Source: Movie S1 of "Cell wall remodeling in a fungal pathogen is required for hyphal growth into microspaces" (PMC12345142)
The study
The authors place microconidia (spores) of the wild type and of isogenic gene-deletion mutants in a PDMS microfluidic device, film them, and ask which genes matter for how hyphae (the fungal filaments) behave at spaces narrower than themselves.

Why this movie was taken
It is the wild-type reference (label WT; tomato-infecting isolate 4287) for the mutant movies. Microconidia were loaded at the device centre and trapped in front of the channels; potato dextrose broth was pumped through at 25°C. The view is label-free transmitted light, with no fluorescent marker. Three channels are stacked in one field, each a narrow passage between wider spaces. Measured channel width is 1.4 ± 0.2 µm, against an average hyphal width of 4.3 ± 0.4 µm; height is 2–3 µm in the channel and 4 µm before and after it. One frame every 20 min; printed clock (h:min) 00:00 to 22:40. Scale bar 20 µm.

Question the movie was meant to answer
What do wild-type spores and any hyphae they form do at the narrow channels, when, and does their shape or growth change there?

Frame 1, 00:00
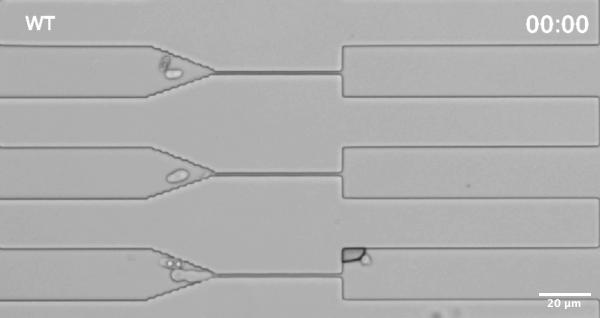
Microconidia of *Fusarium oxysporum* sit at the start of the infection cycle: small, walled, dormant cells that, given nutrients, take up water, swell, set up a polarity site and push out a germ tube. The resulting hypha extends only at its tip, where vesicles, supplied along the cytoskeleton and organised by the Spitzenkörper in filamentous fungi generally, deliver membrane and wall-building enzymes while turgor drives the soft apex forward. Broth supplies the nutrients here. The passages, about a third of a normal hypha's width, ask whether that growth machinery can remodel itself to fit, as it presumably must between plant cells, and whether normal width returns beyond.

The system is now at or just before germination. In the top and middle funnels the spores are still compact and oval, the middle one roughly 9 µm long, with no clear germ tube. In the bottom funnel, one cell already tapers toward the channel mouth; it may have begun to germinate, or it may be a spore pressed into the narrowing by flow. Its neighbour holds bright round inclusions, possibly lipid bodies or vacuoles. No hypha is visible in any channel or beyond. The dark-edged body past the bottom channel is probably a trapped air bubble, with a small spore-like body beside it that could later complicate judging what came through.

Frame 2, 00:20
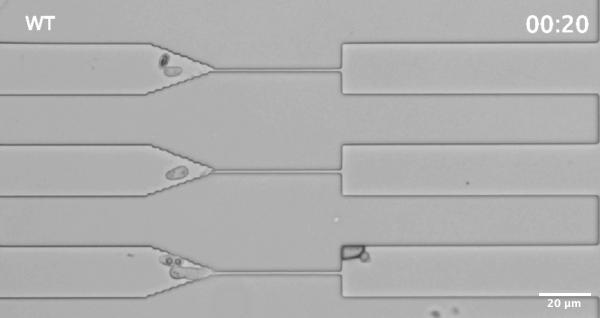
The spores show no measurable growth over these 20 minutes. The middle microconidium keeps its oval outline, still about 8–9 µm long, and the top pair also keep their shape. None has put out a clear germ tube, and all three channels remain empty. The cells' change from light to dark comes from a focus shift, so it does not indicate swelling or a change in their contents.

This fits the early phase of germination, when a spore is probably taking up water, restarting metabolism and protein synthesis, and loosening its wall before polarity becomes visible, though none of that can be seen directly here. The tapered cell in the bottom funnel has not clearly advanced at the channel mouth, so a germ tube and a spore shaped by the funnel both remain possible. Its neighbour's round inclusions persist but now look dark, so they are real refractile bodies whose brightness depends on focus and cannot identify them as lipid or vacuole.

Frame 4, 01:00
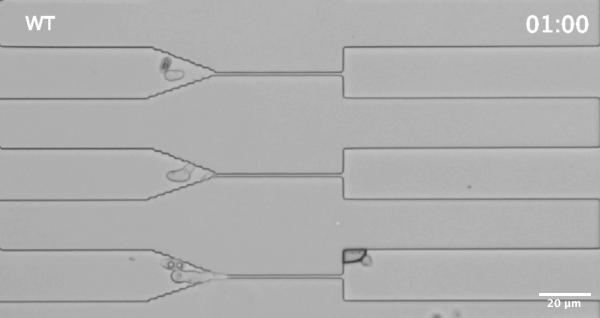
Polarised growth is now under way in two of the three funnels. The middle microconidium has chosen a polarity site at its channel-facing end: a slight corner there at 00:40 has become a blunt germ tube about 3–4 µm long by 01:00, angled toward the funnel wall rather than straight at the opening. Secretion of wall material is probably now concentrated at that one site, with turgor pushing out the softened wall.

In the bottom funnel, the tapered cell's front has moved roughly 4–5 µm into the channel while its rounded rear stayed in place. A probable crosswall, clearest at 00:40, already divides the rear from the tapered front about 5–6 µm short of the mouth. A fixed, partitioned rear and an elongating front favour a germling that had already sent out its tube over a spore pressed in by flow, resolving most of the earlier doubt, though flow could still help steer it. The tip has apparently narrowed to the channel's width on entry, so confinement has not blocked growth at the mouth.

The top pair show no clear germ tube, so germination is not synchronous.

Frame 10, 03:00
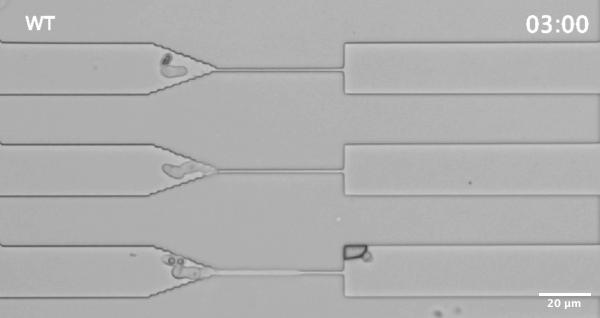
The bottom germling is sustaining tip growth under full lateral confinement. Its hypha lengthens in every frame, from about 5 to roughly 34 µm inside the channel, some two-thirds of the way through. It advances about 3–5 µm per 20 min at first and nearer 6 µm by the end, so narrowing has not stalled it. The spore body stays put, which all but rules out flow pushing the cell through. Secretion is probably focused on a narrower apex, and a thinner tube needs less new wall per micrometre. The acceleration may also reflect the young germling's rising biosynthetic capacity; without an unconfined hypha to compare, these cannot be separated.

The middle germ tube, first angled at the funnel wall, has bent along it and brought its tip to the channel mouth, consistent with redirection by contact.

The lower of the top two spores has lengthened from roughly 7–8 to 10 µm, suggesting swelling or early outgrowth; its neighbour shows no germ tube.

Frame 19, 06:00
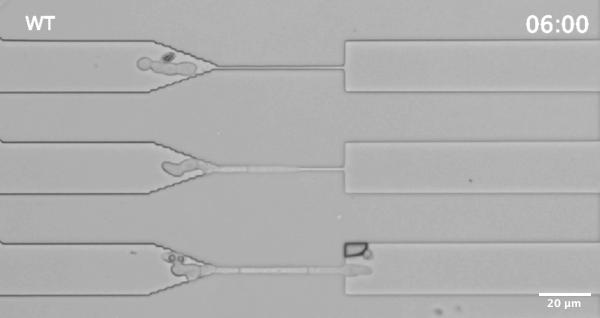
The first hypha has now passed the constriction and recovered width. The bottom tip leaves the channel by about 04:40 and is roughly 10 µm beyond it at 06:00, about 3 µm wide. The narrow form was thus reversible, and the apex probably spread its secretion zone once the walls no longer limited it. It advances about 3–4 µm per 20 min through the last stretch and no faster outside, so the earlier acceleration did not persist.

The middle hypha is in its channel by 03:20, advances about 4–5 µm per 20 min until about 05:20, then slows, reaching roughly 32 µm. In both occupied channels, the hypha looks wider behind the tip than the empty passage does; turgor may be stretching the soft PDMS, though refraction could exaggerate this. Crossbars, two in the bottom hypha (one there by about 04:20, before the tip had left the channel) and one in the middle, are probably septa, suggesting compartments form under confinement.

The top spore has germinated: it lengthens at both ends, more to the rear than toward the channel, to about 18 µm by 05:00 with a probable crosswall near its middle, then from 05:20 swells a rounded outgrowth at the rear pole. It has thus grown from both poles. Its small neighbour remains ungerminated.

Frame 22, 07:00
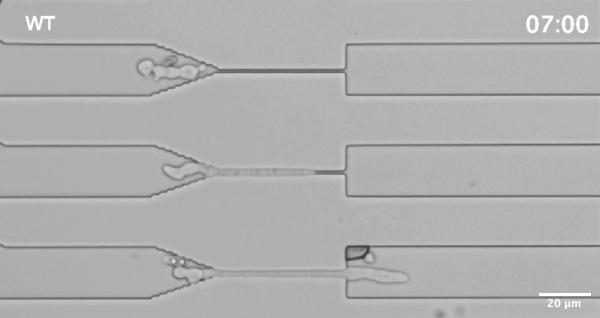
The hypha beyond the bottom channel has resumed fully unconfined tip growth. Its apex advances from about 10 to 24 µm past the exit, some 4–5 µm per 20 min and slightly faster than on emergence. The new segment is now about 4 µm wide, close to the normal hyphal average. Each micrometre therefore needs more membrane and wall than in the channel, so total secretion has probably risen; supplies from the germling must pass through the narrow stretch, which evidently has not closed as a transport route.

The middle hypha stays slow inside its channel. It gains only about 6–7 µm in the hour, roughly half its rate before 05:20, with about 12 µm left. The slowing began at about the time its first crosswall appeared, which may be coincidence; confinement may also be costing this hypha more.

The top germling sets up several growth sites almost together at 07:00. Its channel-facing end shows a small new bump, probably a germ tube starting toward the mouth, while its rear outgrowth has enlarged and two further small bumps appear beneath the rear, one on that outgrowth and one on the body. No single site yet dominates. Its neighbour remains ungerminated.

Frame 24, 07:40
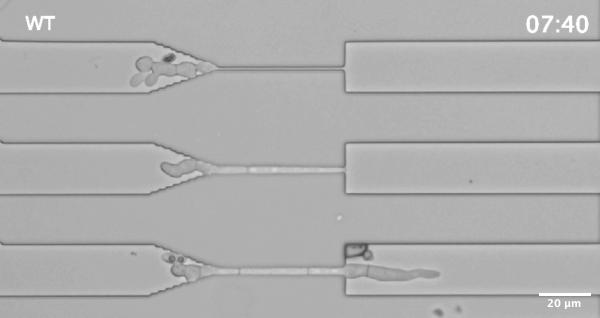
The middle hypha has now traversed its whole channel. Its tip covers the last 12 µm in 40 minutes, more than 5 µm per frame, and stands at the exit without yet widening beyond it. Its slow stretch, about 2 µm per 20 min from about 05:20 to 07:00, was therefore transient and not a lasting cost of confinement.

The bottom hypha extends from about 24 to 37 µm past its exit, some 6 µm per 20 min, its fastest growth outside. Its newest stretch is only about 3 µm wide, ahead of a 5 µm bulge, so width is not yet steady; the apex is probably still adjusting its secretion zone against extension rate. A crosswall now stands about 9 µm beyond the exit, probably a septum that, if perforated as in related fungi, would still let supplies through.

The top germling is growing in several directions at once. Its channel-facing germ tube nears the mouth, but its channel stays empty. The two bumps beneath its rear have become oval outgrowths about 5–6 µm long, enlarging step by step at 07:20 and 07:40, which marks them as growth from the germling and not spores carried in by flow.

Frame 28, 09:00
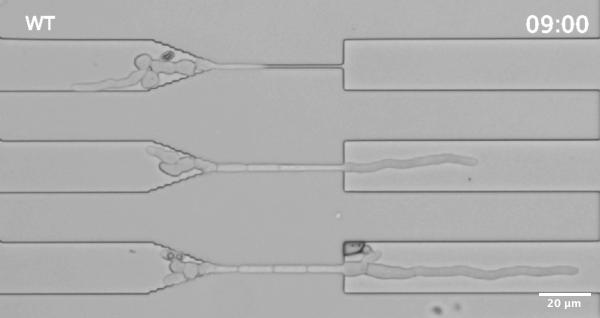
Both emerged hyphae are in accelerating tip growth: the middle one recovers a width of about 3.5–4 µm and reaches some 50 µm past its exit, the bottom one about 90 µm. Their steps rise in parallel, from 9–10 to about 17 µm per 20 min, so passage through the constriction has not impaired the growth machinery. More cytoplasm is probably now feeding each apex. Additional crosswalls inside both channels suggest continued septation.

The top germling enters its channel by 08:20 and reaches about 18–19 µm. One of its two rear outgrowths has become a hypha that grows backward, free in the funnel, at about 5–8 µm per 20 min, similar to the confined tip's 5–8, which suggests confinement costs little speed. The other has only swollen to a rounded body about 6 µm across, so the sites do not develop equally.

New growth sites also appear. From 08:40 the bottom hypha branches just on the germling side of the septum past its exit, so the branch belongs to the compartment behind that crosswall, and outgrowths emerge at the rear of the middle and bottom germlings, as older compartments apparently establish fresh polarity.

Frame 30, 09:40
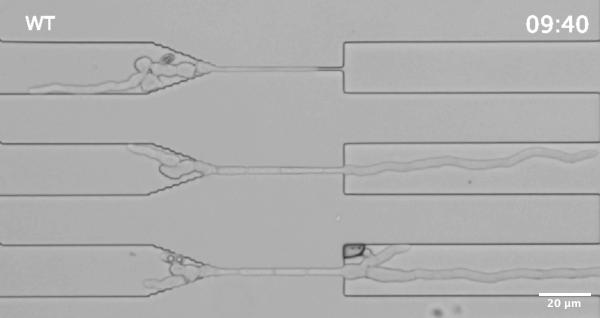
The emerged hyphae are now in fast exploratory extension, and all the new length is added at the apex. The middle hypha advances about 21 and then 25 µm per 20 min to roughly 97 µm past its exit. Its older bends stay fixed, so the wall behind the tip has set while secretion and turgor drive the front. A growing length of cytoplasm behind the tip probably supplies this acceleration. The bottom hypha leaves the view by 09:20, so its speed can no longer be measured.

The top hypha reaches about 39 µm inside its channel, gaining some 10 µm per frame and leaving about 10 µm. Its free rear hypha gains 6–7 and then about 10 µm, again suggesting little cost of confinement.

The bottom branch lengthens from about 6 to 18 µm, meets the side wall and turns along it, another likely contact redirection. The rear outgrowths of the middle and bottom germlings each lengthen by about 7–8 µm, so older compartments are sustaining new tips alongside the leading ones.

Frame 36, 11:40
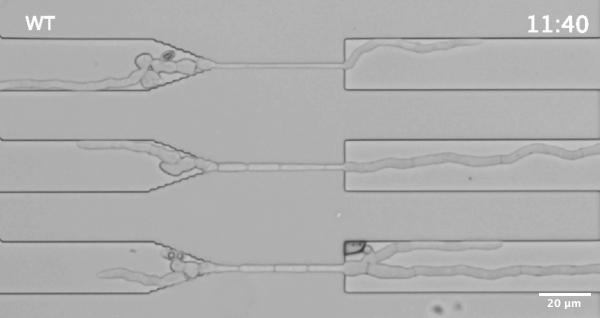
All three wild-type germlings have now crossed the constriction. The top hypha emerges by 10:00, widens to about 3–3.5 µm, bends to the side wall and follows it, leaving and regaining it, to about 52–55 µm past the exit. Recovery of width is therefore repeatable here. Its free rear hypha leaves the view by 10:00, still speeding up.

From then on, tip growth slows almost everywhere it can be measured. The bottom branch, running along its wall, gains 8–10 µm per 20 min until 10:40, then about 5 and finally only 1–2. The middle and bottom rear hyphae fall from about 5 µm to near zero by 11:20, and the top hypha drops from about 13 to 8. Because three separate germlings slow together, including tips that never entered a channel, a shared cause such as nutrient, oxygen or flow limitation is more likely than confinement. Favouring of the leading tips, now out of view, could contribute.

Septation meanwhile extends into the regrown hyphae: probable septa stand about 60 and 26 µm past the middle exit and about 67 µm past the bottom one, and another crosses the bottom branch roughly 10 µm from its base.

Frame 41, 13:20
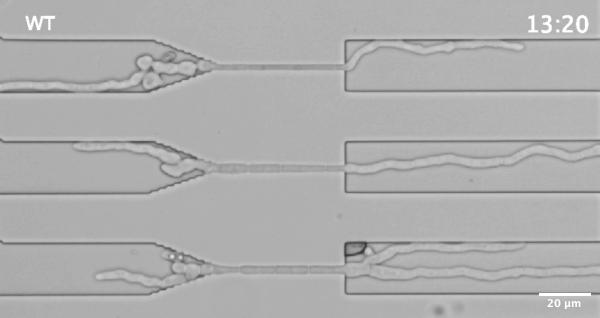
The germlings are moving from extension toward near-standstill, as every tip still in view decelerates. The top hypha advances from about 52 to 69 µm past its exit, its steps shrinking from roughly 6 µm to 1–2 µm per 20 min. Its newest stretch looks slimmer, about 2.5 µm, so delivery of wall and membrane to the apex is probably falling. The bottom branch rallies first, adding about 9 µm along its wall by 12:40, then stops, although a probable septum had already crossed it by 11:00; that crosswall therefore did not itself end its growth.

The middle and bottom rear hyphae gain only about 1–2 µm each over the whole interval. Since they never entered a channel and halt first, this further weakens confinement as the cause; limiting nutrient or oxygen, or cytoplasm drawn to leading tips beyond view, remains plausible. Older segments keep their width, with no collapse, so turgor is probably not grossly lost. No new branches appear and earlier septa persist, leaving the network structurally stable while its visible apices go quiet.

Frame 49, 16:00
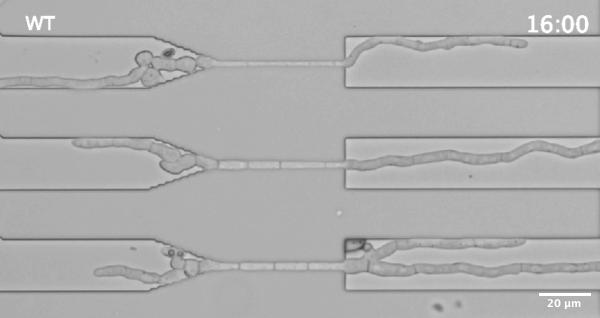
The visible tips have essentially arrested, and the colony front in this field has become a stationary, compartmented network. Over 160 min the top hypha adds only about 1–2 µm, the bottom branch and both measurable rear hyphae change by 1 µm or less, and no new branch appears. Secretion at these apices has probably fallen too low to extend the wall. The hyphae keep their outlines without collapse, so they are probably quiescent rather than burst or dead, although this contrast cannot test viability, and the leading tips beyond view may still be growing.

A focus shift at 16:00 makes crosswalls much clearer. Probable septa divide the confined middle and bottom hyphae into compartments roughly 12–18 µm long, and a fainter one crosses the top channel. They stand where crosswalls first showed between about 04:00 and 11:00, so they are old partitions laid down during or soon after each hypha's passage, and confinement did not prevent septation. A few pale patches now mark the regrown hyphae, which looked even at 11:40, probably early vacuoles. A possible septum only a few micrometres behind the top tip would suit an apex that has stopped, since growing Fusarium apices generally head longer compartments.

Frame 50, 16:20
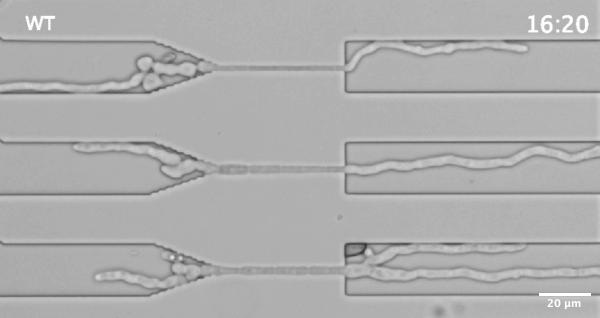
The network stays arrested. Over these 20 minutes the top hypha's tip, the bottom branch and the middle and bottom rear hyphae show no measurable advance. The bends and widths of older segments also hold, and no new branch has formed. The visible apices are probably still secreting too little wall and membrane to extend, while set walls hold the hyphae's shape. The unchanged outlines again argue against bursting or gross collapse, but they cannot separate quiescent cells from dead ones.

The hyphae turn from dark to bright, and most crosswalls fade, even beside the bottom branch point, because the focus has shifted. The septa have almost certainly not dissolved, nor have the cells refilled. The possible septum just behind the top tip cannot be confirmed at this focus, so its link to the arrest remains tentative.

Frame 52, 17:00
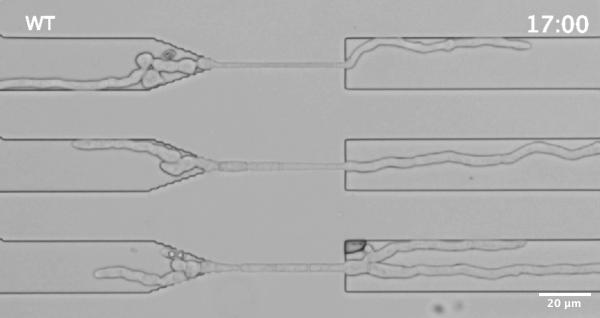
The network remains arrested, so the quiet state now holds through 17:00. The bottom branch stays put, and the apparent gain of about 1 µm at the top tip and the rear tips comes with a focus change that redraws their outlines, so I don't count it as growth. Older bends and unconfined widths hold, with no new branches.

The sharper walls do help with confinement. Crosswalls again show in the middle and bottom confined hyphae, which supports lasting septa. The middle hypha has a segment near its entrance, about 11 µm long and bounded by crosswalls, that looks wider than the stretch beyond; the bottom hypha also looks wider than the top one. Seeing this at another focus makes pure refraction less likely and favours turgor pressing the walls against soft PDMS, possibly differently in each compartment, though pressure isn't measured here. No crosswall is evident just behind the top tip, so the tentative septum at 16:00 gains no support.

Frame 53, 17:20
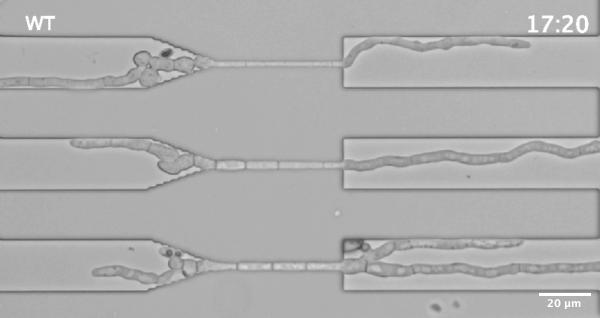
The network remains nearly arrested, but its contents are changing: vacuoles are probably spreading through the quiet hyphae. Pale patches now alternate with darker stretches along the confined middle and bottom hyphae. The confined bottom compartments looked nearly even at a similar focus at 16:00, and the regrown hyphae looked even at 11:40, so most of this patchiness has developed since growth stopped and is not a product of focus alone. Enlarging vacuoles are common in older or starved fungal compartments, and in Aspergillus oryzae the vacuoles of basal cells take up organelles by autophagy (PMC3004950); whether that happens here cannot be seen. The stopped bottom branch looks more granular than its parent hypha, so its contents may differ, through vacuolation, storage bodies or decline.

The bottom branch and rear tips hold their places, and no branch has formed. The top tip stands about 1–2 µm beyond its 16:00 position at the same focus, so it may be creeping.

Crosswalls stand out sharply in the confined hyphae at the same spacing as at 16:00, and at about 67 µm past the bottom exit, where one already showed at 11:00. These are lasting septa.

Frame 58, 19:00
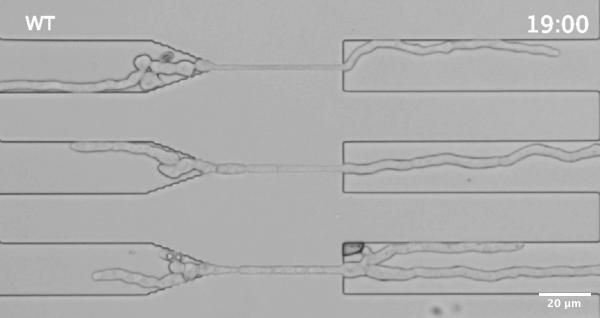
The top hypha has restarted tip growth after more than three hours of near-arrest, so its apex was quiescent and alive. It creeps about 1 µm or less per frame until 18:00, then gains roughly 3, 3.5 and 4 µm per 20 min. Its tip reaches about 83 µm past the exit, some 12 µm further, far more than the focus change could create. The steady acceleration suggests that vesicle delivery to the apex is being rebuilt, with turgor sufficient to extend new wall. The new stretch stays slim and runs on beside the channel wall.

The bottom branch and the middle and bottom rear tips do not move. A general recovery of the broth supply would be expected to wake them too, so the restart is probably local, through recycled cytoplasm, redirected supplies or conditions in that channel. This weakens a single shared limitation as the full explanation of the arrest, and the tentative septum behind this tip as its cause. The fading vacuoles and crosswalls reflect focus.

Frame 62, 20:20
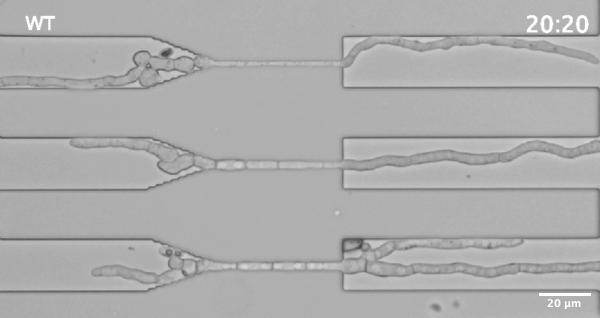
The top hypha's restart peaks and then slows. Its apex gains about 5 µm in each of the first two 20 min steps, then roughly 3 and finally about 2 µm, reaching some 98–100 µm past the exit, where the wide passage opens at the edge of the view. Vesicle delivery recovered enough to build about 15 µm of slim hypha in 80 minutes. A limited supply of recycled cytoplasm could explain the slowing, as could local changes near the opening or a tip turning out of the plane; with the apex at the edge of the view, the frames cannot show whether growth is ending.

The bottom branch and the middle and bottom rear tips remain arrested, so growth stays confined to one visible apex.

At 20:20, crosswalls reappear sharply in the confined hyphae and at about 60 and 67 µm past the middle and bottom exits, matching earlier positions. These septa are therefore lasting partitions. Pale patches in the confined bottom hypha are stronger than at 17:20, so vacuoles are probably still enlarging there. Dark granules again mark the stopped branch, suggesting altered contents or storage bodies, but not death.

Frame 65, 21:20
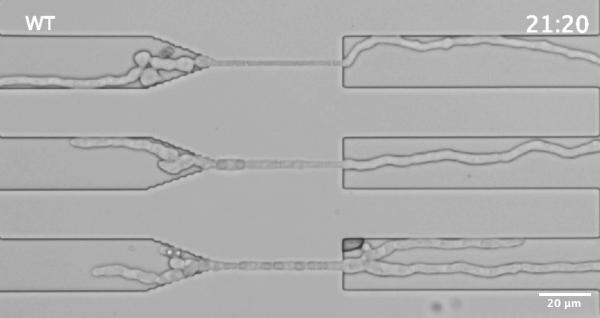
The top hypha keeps growing. Its apex leaves the view by 20:40, and full-width hypha now crosses the edge, so the tip has advanced at least about 2 µm since 20:20. Its speed can no longer be measured, but its secretion and turgor clearly had not stopped when it slowed near the passage opening.

The bottom branch and the middle and bottom rear tips remain arrested, and no new branch appears, so growth in this network is still selective between apices.

Inside the confined bottom hypha, a row of blocks a few micrometres long now looks dark, in the stretch where patches looked pale at 21:00. This reversal comes with the focus change, but the recurring pattern suggests real differences in refractive index within the compartments, probably vacuoles alternating with denser cytoplasm. The middle hypha's wide compartment near its entrance also persists, so the confined cells keep their internal organisation.

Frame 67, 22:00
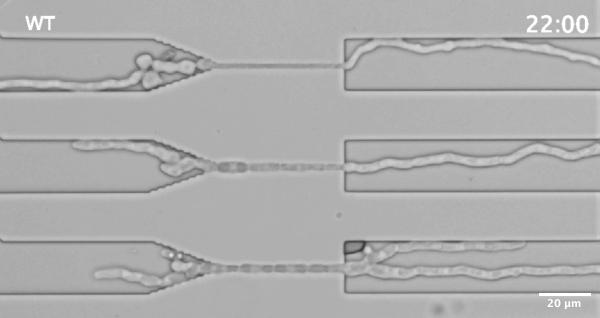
The visible network stays arrested, and the septum beside the bottom branch has proved very durable. The branch tip and the middle and bottom rear tips do not advance relative to the channel walls, no new branch forms, and any growth by the leading tips is out of view.

At 21:40 a crosswall shows sharply about 9 µm past the bottom exit, where one stood at 07:40, so this septum has probably stood for some 14 hours. Because the branch arose on its germling side, it separates the branch from the leading hypha and not from the germling. A second crosses the branch roughly 10 µm from its base, where one already showed at 11:00 while the branch was still growing, so the outer branch is a separate compartment but that partition did not stop it at once. Plugging of the septal pore could isolate it, but in Aspergillus niger more than half of apical compartments kept growing after the compartment behind was cut (PMC5519613), so isolation alone need not cause arrest, and the pore cannot be seen here.

The blocks in the confined bottom hypha turn pale, then dark again as focus shifts, yet keep their positions. This supports stable vacuoles or cytoplasm domains rather than moving contents. The middle hypha's wide compartment also persists.

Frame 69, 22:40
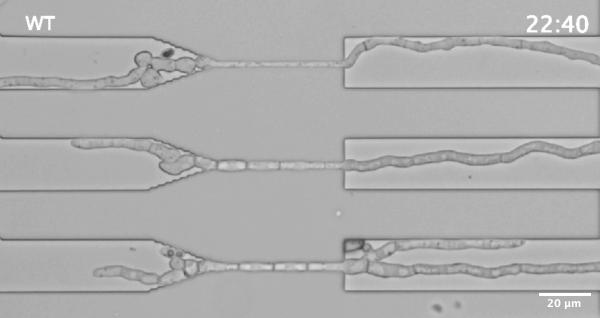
The visible network ends the movie with its remaining tips arrested but intact, and still septating. The bottom branch and the middle and bottom rear tips have not advanced, and no new branch has formed, while any growth by the leading tips is out of view.

Septa about 26 and 60 µm past the middle exit match positions recorded at 11:40, so they have probably stood for some 11 hours. The top hypha now has a very distinct crosswall roughly 8 µm past its exit. None showed there at 20:20 or 21:00 at a similar focus, so this one has probably formed or thickened since, long after the tip passed. A possible second one near 68 µm lies close to a dark mark just behind the tip at 16:00 and 17:40; if it is a septum that was already present then, it did not prevent the later restart.

Pale blocks still fill the confined compartments between lasting crosswalls, stronger than at 17:20, probably vacuoles that have gone on enlarging. Overall, these wild-type hyphae grew through narrow while forming septa, then regained width, so the constriction reshaped growth without lasting damage.

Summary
Microconidia germinate by concentrating secretion at a polarity site, and turgor then drives tip growth. The bottom hypha was in its channel by 01:00, when the middle spore had a clear germ tube. The top spore germinated by 05:00, growing from both poles, but the small neighbours of the top and bottom germlings never visibly did. The bottom hypha emerged by about 04:40, the middle crossed by about 07:40, and the top emerged by 10:00. Each regained width beyond the exit, reaching about 3–4 µm, and probable septa formed in the confined stretches from about 04:00. Growth accelerated to about 25 µm per 20 min in the middle hypha by 09:40, while rear hyphae and a branch arose from older compartments. From about 10:40 the visible tips slowed, and they had nearly stopped by 16:00, with the leading middle and bottom tips and the top rear hypha already out of view. Pale, probably vacuolar patches then spread through the older compartments. The top apex restarted by 18:20 and left the view by 20:40, while the other visible tips stayed arrested. The set walls and septa persisted to 22:40.

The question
The movie clearly answers that wild-type hyphae can enter, traverse and leave these channels: all three did, with narrow growth inside and recovery of width outside. Frames 00:00, 07:00 and 13:20 show the sequence, and 17:20 and 22:40 show lasting septa. Fixed spore bodies rule against flow pushing cells through.

It answers only partly how confinement affects growth. Confined tips advanced about 3–6 µm per 20 min in the two early germlings, apart from a slow stretch of about 2 µm per 20 min in the middle one from 05:20 to 07:00, and 5 rising to 12 µm in the top one, which kept pace with its own unconfined rear hypha. Faster growth came after exit, but germling age also changed; in earlier work almost all F. oxysporum hyphae passed 1 µm channels while maintaining about 83 µm per hour (PMC8092280), so the slow early passage here probably reflects young germlings more than confinement. Exact confined width is uncertain because refraction and probable PDMS stretching intervene. Three channels cannot give a success rate.

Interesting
The older confined compartments look about 2.5–4.5 µm wide, wider than the empty channel, especially one near the middle entrance (17:20, 22:40). The holographic and DIC wild-type movie also shows occupied channels wider than the empty stretch ahead, so refraction alone is unlikely. Turgor may be deforming the PDMS compartment by compartment. Fairly confident of the widening, less of its cause; calibrated stiffness, confocal wall imaging and osmotic shifts would test it.

The top apex restarted after over three hours of near-arrest while other visible tips stayed still. Its quiescence was reversible, and the patches that spread through older compartments meanwhile suggest that recycled cytoplasm could have supplied it. An emerged fmk1Δ hypha in the companion movie also stalls, from about 16:00 to 22:00, and restarts, so this may be a general response to ageing or limited supply in the device. Confident of the restart, unsure of the cause; nutrient pulses, vacuole, vesicle and Spitzenkörper markers, and septal-pore imaging would help.

The top hypha crossed in roughly two hours, against about four for the earlier two, and had already built a larger germling with rear outgrowths. More biosynthetic capacity behind the tip may speed passage. This is tentative, with three cells and possible channel differences; relating transit time to germling volume across many channels, and laser-severing rear hyphae, would test it.

